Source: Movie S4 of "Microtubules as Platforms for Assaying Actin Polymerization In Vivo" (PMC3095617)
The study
The authors fuse candidate actin-nucleating proteins or their fragments to EGFP and a microtubule-binding sequence (MBD, from the C-terminus of human MAP4). They express these fusions in cultured cells, mainly B16-F1 mouse melanoma cells, and ask what the fused proteins do when placed on microtubules.

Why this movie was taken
It is a control for the targeting tag. The construct is EGFP-MBD alone, without the Arp2/3-activating VVCA domain of N-WASP used in the main construct. The cell (presumably B16-F1; the caption does not say) also expresses mCherry-p16B (ArpC5B), a subunit that marks the Arp2/3 complex. It is live epifluorescence imaging, shown in greyscale as two side-by-side panels of the same cell region: left, MBD (the microtubule-binding tag); right, p16B (Arp2/3 complex). There are 30 frames; the printed clock is blank in the first frame and reads 290 s in the last, so probably about 10 s per frame. Scale bar 10 µm.

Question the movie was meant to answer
Where is the Arp2/3 complex in a cell expressing the microtubule-binding tag alone, and how does its distribution compare with that of the tag over time?

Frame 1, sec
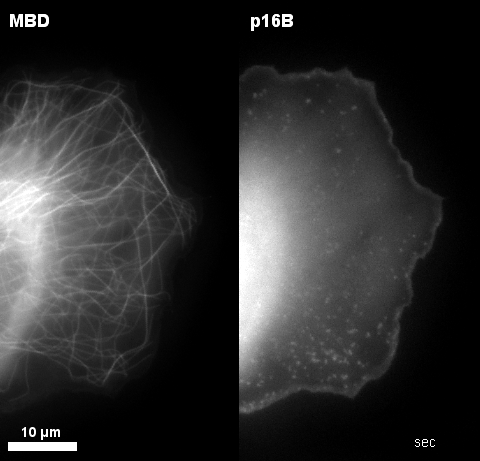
The cell holds out a broad, thin lamella and runs two largely separate polymer systems in it. Microtubules, coated by EGFP-MBD, fan out from the dense region beside the nucleus, cross one another, and in places bend and bundle along the periphery; most stop short of the outermost rim. Actin assembly at that rim depends on the Arp2/3 complex, which in other work on B16-F1 cells is switched on by WAVE downstream of Rac [PMC9511706] and branches new filaments off existing ones to push the membrane forward.

Here mCherry-p16B lines nearly the whole cell margin as a narrow continuous band, as expected of a lamellipodium, and also sits in small puncta, most crowded in the lower part of the lamella. These are probably endocytic or vesicle-associated actin patches, though one frame cannot tell. The strong haze toward the cell centre is mostly soluble complex in the thicker cell body, seen out of focus by epifluorescence.

The test is whether the tag itself draws Arp2/3 onto microtubules. MBD lacks the VVCA domain that binds and activates the complex, so it should not. At the start, p16B traces no filaments matching the microtubule array, so Arp2/3 appears to keep its normal sites. Whether the rim is advancing remains to be seen.

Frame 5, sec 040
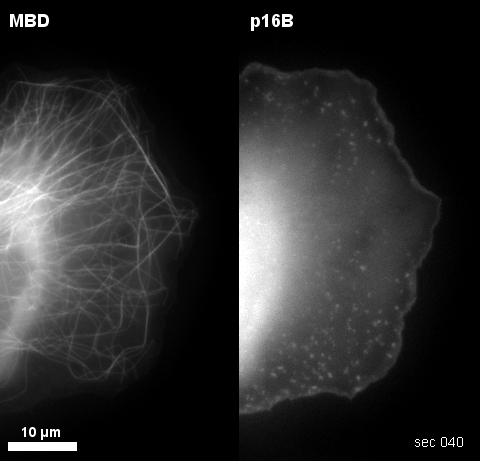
The cell is remodelling its actin sites and microtubules while its margin stays nearly in place. The p16B band remains continuous, but over 40 s the rim shifts by only about 1 µm or less, smoothing some notches. Arp2/3 may still be branching filaments there, with assembly largely balanced by retrograde flow, though flow is not resolved.

The Arp2/3 puncta change much faster: they become more numerous in the upper lamella, reaching close to the rim, while the lower cluster loosens. Assembly and disassembly of actin patches, movement, or both could explain this; 10 s sampling is too coarse to follow most individuals.

The peripheral microtubule bundle persists, while nearby microtubules bend, shift and curl inside the protruding corner. Motors or actin flow probably push them, and growth against the edge may contribute. Even as the array rearranges, p16B does not take on its filamentous pattern, supporting MBD as a neutral tag for Arp2/3.

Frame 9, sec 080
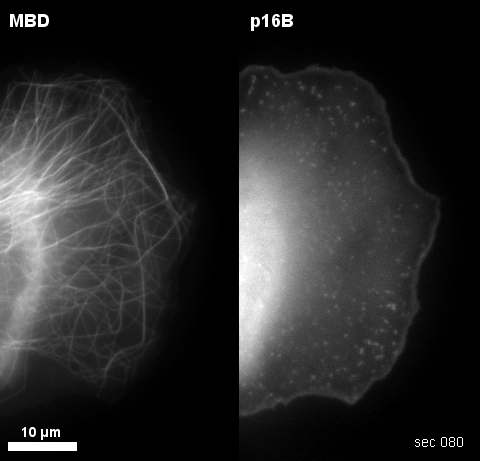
The cell now protrudes locally, filling shallow notches in its margin. The lower-right edge and the upper shoulder each move out by roughly 1 µm. At the lower-right notch, p16B first broadens into a diffuse patch just behind the edge at about 60 s, then resolves into a narrow band along the advanced rim by 80 s. This fits a burst of Arp2/3 branching followed by membrane advance, though a small ruffle folding back could look similar.

The Arp2/3 puncta turn over quickly. The crowded group near the lower margin lasts until about 70 s and has largely faded by 80 s, while puncta stand out nearer the lower-right edge. Dimming in place suggests disassembly within 10–20 s, in the range of endocytic actin patches in other cells, but no endocytic marker confirms this.

The long peripheral microtubule bundle goes from nearly straight to bowed, and others buckle or curl, indicating compressive or sideways force. p16B still follows none of them.

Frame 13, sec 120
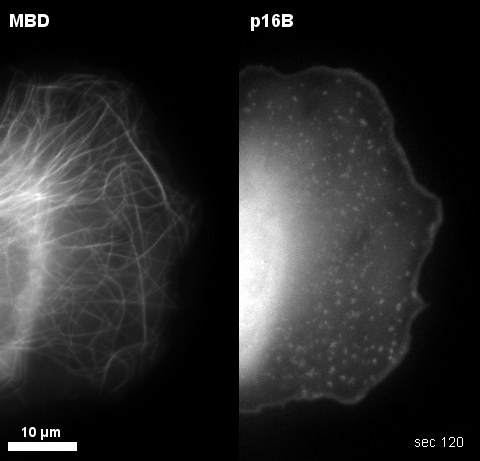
The cell is reshaping its margin piecemeal, protruding at the upper shoulder by about 0.5–0.7 µm while a small bump on the right edge becomes a pointed spike. The spike's tip moves out by roughly 1 µm as the flank just below it draws in slightly, so extension and local retraction both shape it. p16B concentrates at the spike's base around 100–110 s and is weak toward the tip. Branched actin at the base could feed a bundled, filopodium-like core, but an adhesion holding the tip is also possible. A faint microtubule appears to run toward the spike and may contribute.

Below the protruding corner, the p16B band thickens from 100 s, suggesting more branching or slight ruffling. The right-edge cluster of Arp2/3 puncta breaks up within about 20 s. A fresh crowd appears near the lower margin from 100 s, where puncta had dimmed at 80 s, so that loss was brief and the region keeps making new patches. By 120 s puncta are spread across the lamella.

The peripheral microtubule bundle persists while a more central microtubule bends into an arch. p16B traces neither, so the tag alone still shows no recruitment of Arp2/3.

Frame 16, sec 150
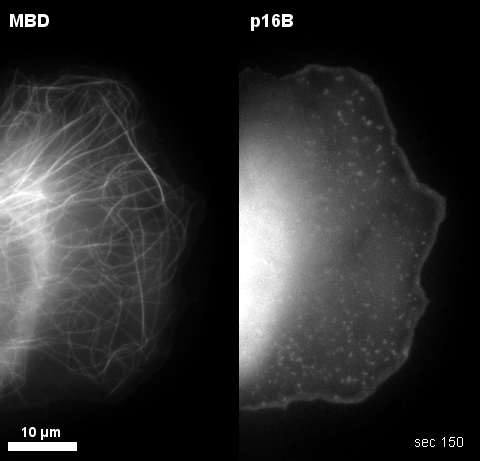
The cell is evening out its margin, with some stretches advancing while another loses its Arp2/3 and draws back. The spike on the right edge turns into a blunt bump, mostly because the margin beside it moves out by about 0.5–1 µm, lined by p16B. Branched assembly in the flanks probably caught up with the tip. The faint microtubule I linked to the spike is no longer evident there, so its support looks weaker.

At the upper-left margin, the p16B band fades steadily from about 120 s and is gone by 150 s, while the edge there becomes ragged and recedes by roughly 0.6–0.9 µm. This suggests that Arp2/3 activation has locally dropped, so that retraction or actin flow is no longer matched by new branching.

The puncta redistribute again: they fade from the upper-left and mid-lamella but stay bright behind the upper shoulder, consistent with turnover, though a small focus shift could dim some.

Near the protruding corner, microtubules bend into arcs along the inside of the edge, probably deflected by membrane or actin flow. The peripheral bundle holds its course, and p16B still traces neither it nor the arcs.

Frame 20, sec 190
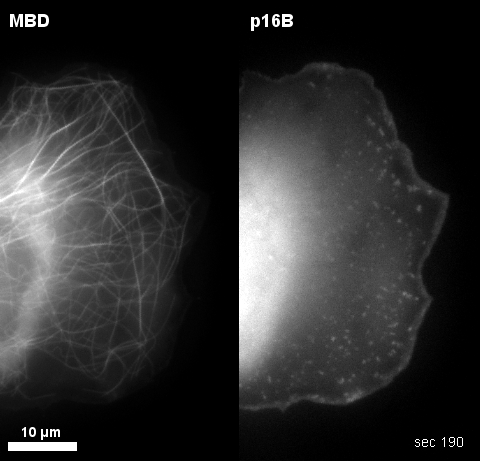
The cell keeps building protrusions where Arp2/3 lines the edge, and the margin is turning angular. Between the upper shoulder and the protruding corner, a nearly straight stretch bulges out by about 1 µm, clearly from 180 s, with a p16B band along its new front. The corner and the right-edge bump both sharpen into points, so the blunting I described was temporary. Their tips may be held by adhesions or stiffened by bundled actin, neither of which is labelled.

The upper-left margin shows the reverse. It stays without a p16B band until 180 s and recedes by roughly another 0.5 µm, and at 190 s a thin band begins to return.

At the lower margin, p16B thickens into a bright patch from 170 s without clear advance, suggesting local branching or a small ruffle. Puncta thin out behind the upper shoulder and toward the cell body, while others appear nearer the corner and right edge, as expected of turnover with shifting sites.

Inside the lamella, a bent microtubule straightens beside a persistent loop, and others lie along the inner edge of the corner. p16B outlines none of these, further supporting the tag's neutrality.

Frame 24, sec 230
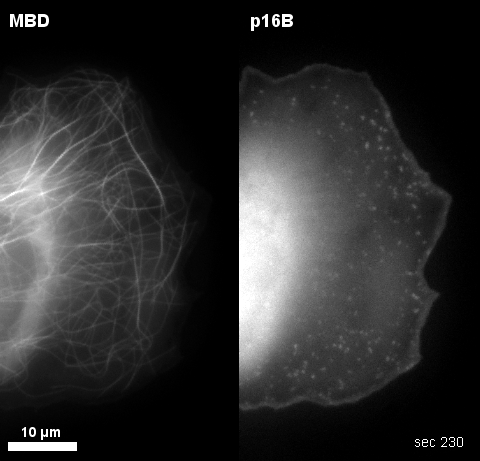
The cell keeps protruding at several stretches of its margin, while the large right-hand corner barely moves. The hollow just above that corner fills out by about 1–1.5 µm, and the lower-right flank advances by a similar amount into a new angular corner, both lined by p16B. The smaller right-edge point extends by about 1 µm while the edge beneath it stays concave. Such scalloping would arise if Arp2/3-driven assembly outpaces flow at some sites while others are held, probably by unlabelled adhesions.

At the upper left, where the band had faded, p16B again lines a smoother edge that has moved back out by about 0.4–0.9 µm, so that loss was reversible. The bright lower patch thins to a narrow band, fitting a transient burst or ruffle. Puncta reappear behind the upper shoulder as the right-edge group thins.

The straight microtubule along the upper margin gives way to curved ones after 200 s, through buckling or replacement, while the loop and long peripheral bundle persist. p16B still outlines none of them.

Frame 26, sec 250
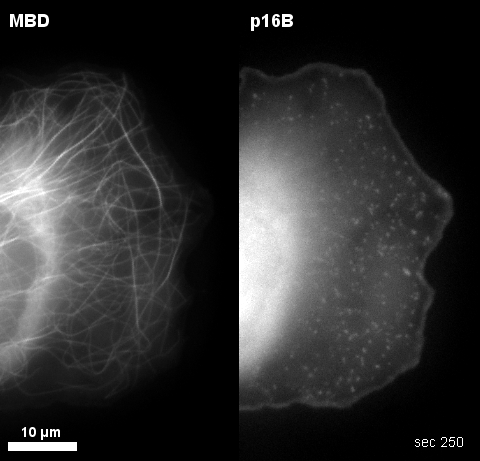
The cell is rounding off its angular margin, again without moving the whole front. The small right-edge point draws back by about 0.6 µm within the first 10 s and stays blunt. A weakening adhesion or inward actin flow outpacing assembly could cause this. The larger corner rounds off as p16B lines its flanks and forms a small bright patch just above it, while the margin between this corner and the upper shoulder smooths. Branched assembly beside the tips probably helps erase the points, so they were short-lived.

The Arp2/3 puncta first gather near the corner and adjacent concavity, then by 250 s spread more evenly through the mid-lamella as the group behind the upper-right edge thins. Turnover fits this, though a slight focus change may add to their number.

The peripheral microtubule bundle persists, but the loop loses its rounded outline and becomes a peaked arch, presumably pulled or pushed by motors or flow. p16B still follows neither.

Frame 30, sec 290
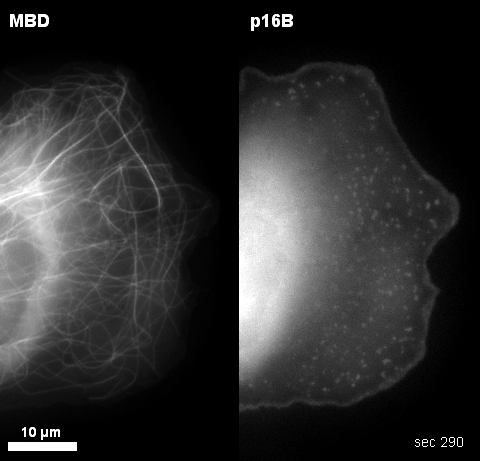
The cell ends with its margin still protruding piecemeal and Arp2/3 still separate from the microtubules. The large right-hand corner pushes out steadily by about 1 µm from 250 s, while the upper shoulder and lower-right flank advance by about 0.5–0.8 µm. The small right-edge point, blunt at first, sharpens again by 290 s. p16B lines these stretches, as expected if branched assembly locally outpaces retrograde flow.

The cell body has followed: since the start, the perinuclear band of microtubules and the p16B haze have both moved about 1.5–2 µm toward the lamella, gradually and mostly after 80 s. Cytoskeletal pulling on the nucleus could do this, but no force is reported here.

The Arp2/3 puncta regroup just behind the upper margin and near the corner, but thin out between them, consistent with continued turnover.

The straight microtubule or bundle inside the right edge loses brightness after 270 s, leaving fainter, bent strands, through unbundling, partial depolymerization or displacement. Fine microtubules curve into the advancing corner, while the long peripheral bundle and peaked arch persist.

p16B outlines none of these, so over 290 s the tag alone causes no visible Arp2/3 recruitment, though weak binding could hide in the central haze.

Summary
The cell runs two largely separate polymer systems. Arp2/3 complex, marked by p16B, lines the margin, where it presumably branches actin to push the membrane, and also forms transient puncta in the lamella. Microtubules, coated by EGFP-MBD, fan out behind that margin and mostly stop short of it.

Over 290 s the cell protrudes piecemeal. Notches in the margin fill by 80 s. Small points on the right edge form, blunt and re-form from about 100 s onward. At the upper left the p16B band is lost by 150 s as the edge draws back about 1 µm; it returns from 190 s and is restored by 230 s, with the edge only partly recovered. Small steps add up to a net advance of roughly 4 µm at the lower-right flank and 2 µm at the large corner, so the cell does spread, but unevenly. The cell body follows by about 1.5–2 µm. Most puncta turn over or move within 10–20 s: only about a quarter still have a punctum at the same spot after 20 s.

Microtubules bend and form a loop that becomes a peaked arch by 250 s. They fill the large corner at the start, lie behind its advancing rim by 150–190 s, and a few curve into it again by 290 s. The long peripheral bundle persists throughout.

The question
With the tag alone, Arp2/3 stays at the cell margin and in lamellar puncta, over a diffuse central pool, and does not take on the microtubule pattern. The best test is the long peripheral bundle: it is bright, lies in thin cytoplasm and is present in every frame. MBD there is more than double its surroundings, yet p16B on the bundle averages within about 1% of the cytoplasm beside it, rising to at most 10% around 160–190 s, when puncta crowd next to it. The loop at 230 s and arch at 290 s agree.

The paper's MBD-VVCA movie (Movie S2) shows what recruitment looks like: fine detail in p16B correlates with the microtubules at about 0.8, against 0.08 in this lamella. That small residue exceeds the value when the panels are offset, so a trace of association, some puncta lying by microtubules, or signal bleed-through is possible, but not recruitment on the VVCA scale.

For the thin lamella the answer is clear. For the cell centre it is only partial (correlation about 0.2), because shared thickness and out-of-focus p16B could mimic or hide weak binding. This is one cell, and the comparison is with a different one.

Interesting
The peripheral bundle sits about 2–3 µm behind the upper-right margin at the start and about 5 µm behind it by 290 s, because the margin advances while the bundle drifts inward by about 1 µm. The cell body moves the other way, so this is not stage drift. Retrograde actin flow may carry the bundle, or motors may pull it. The drift is fairly certain, the cause is not. Actin speckle imaging, with and without myosin II inhibition, would test this.

The Arp2/3 puncta shift between zones: the lower cluster dims at 80 s, returns from 100 s and then dwindles, and a group near the large corner is prominent by 230 s. Regional bursts of endocytosis or of vesicle-associated actin are possible; in human stem cells Arp2/3 joins a subset of clathrin sites late, before scission [PMC9217951]. I am confident of the redistribution but not of the puncta's identity. Faster TIRF imaging with clathrin and cortactin markers would help.

The upper-left margin loses its p16B band, turns ragged and recedes, then recovers. Local Rac–WAVE signalling may switch off and back on, though an edge lifting out of focus could look similar. Confidence is moderate. Co-imaging WAVE and a membrane marker would separate these.

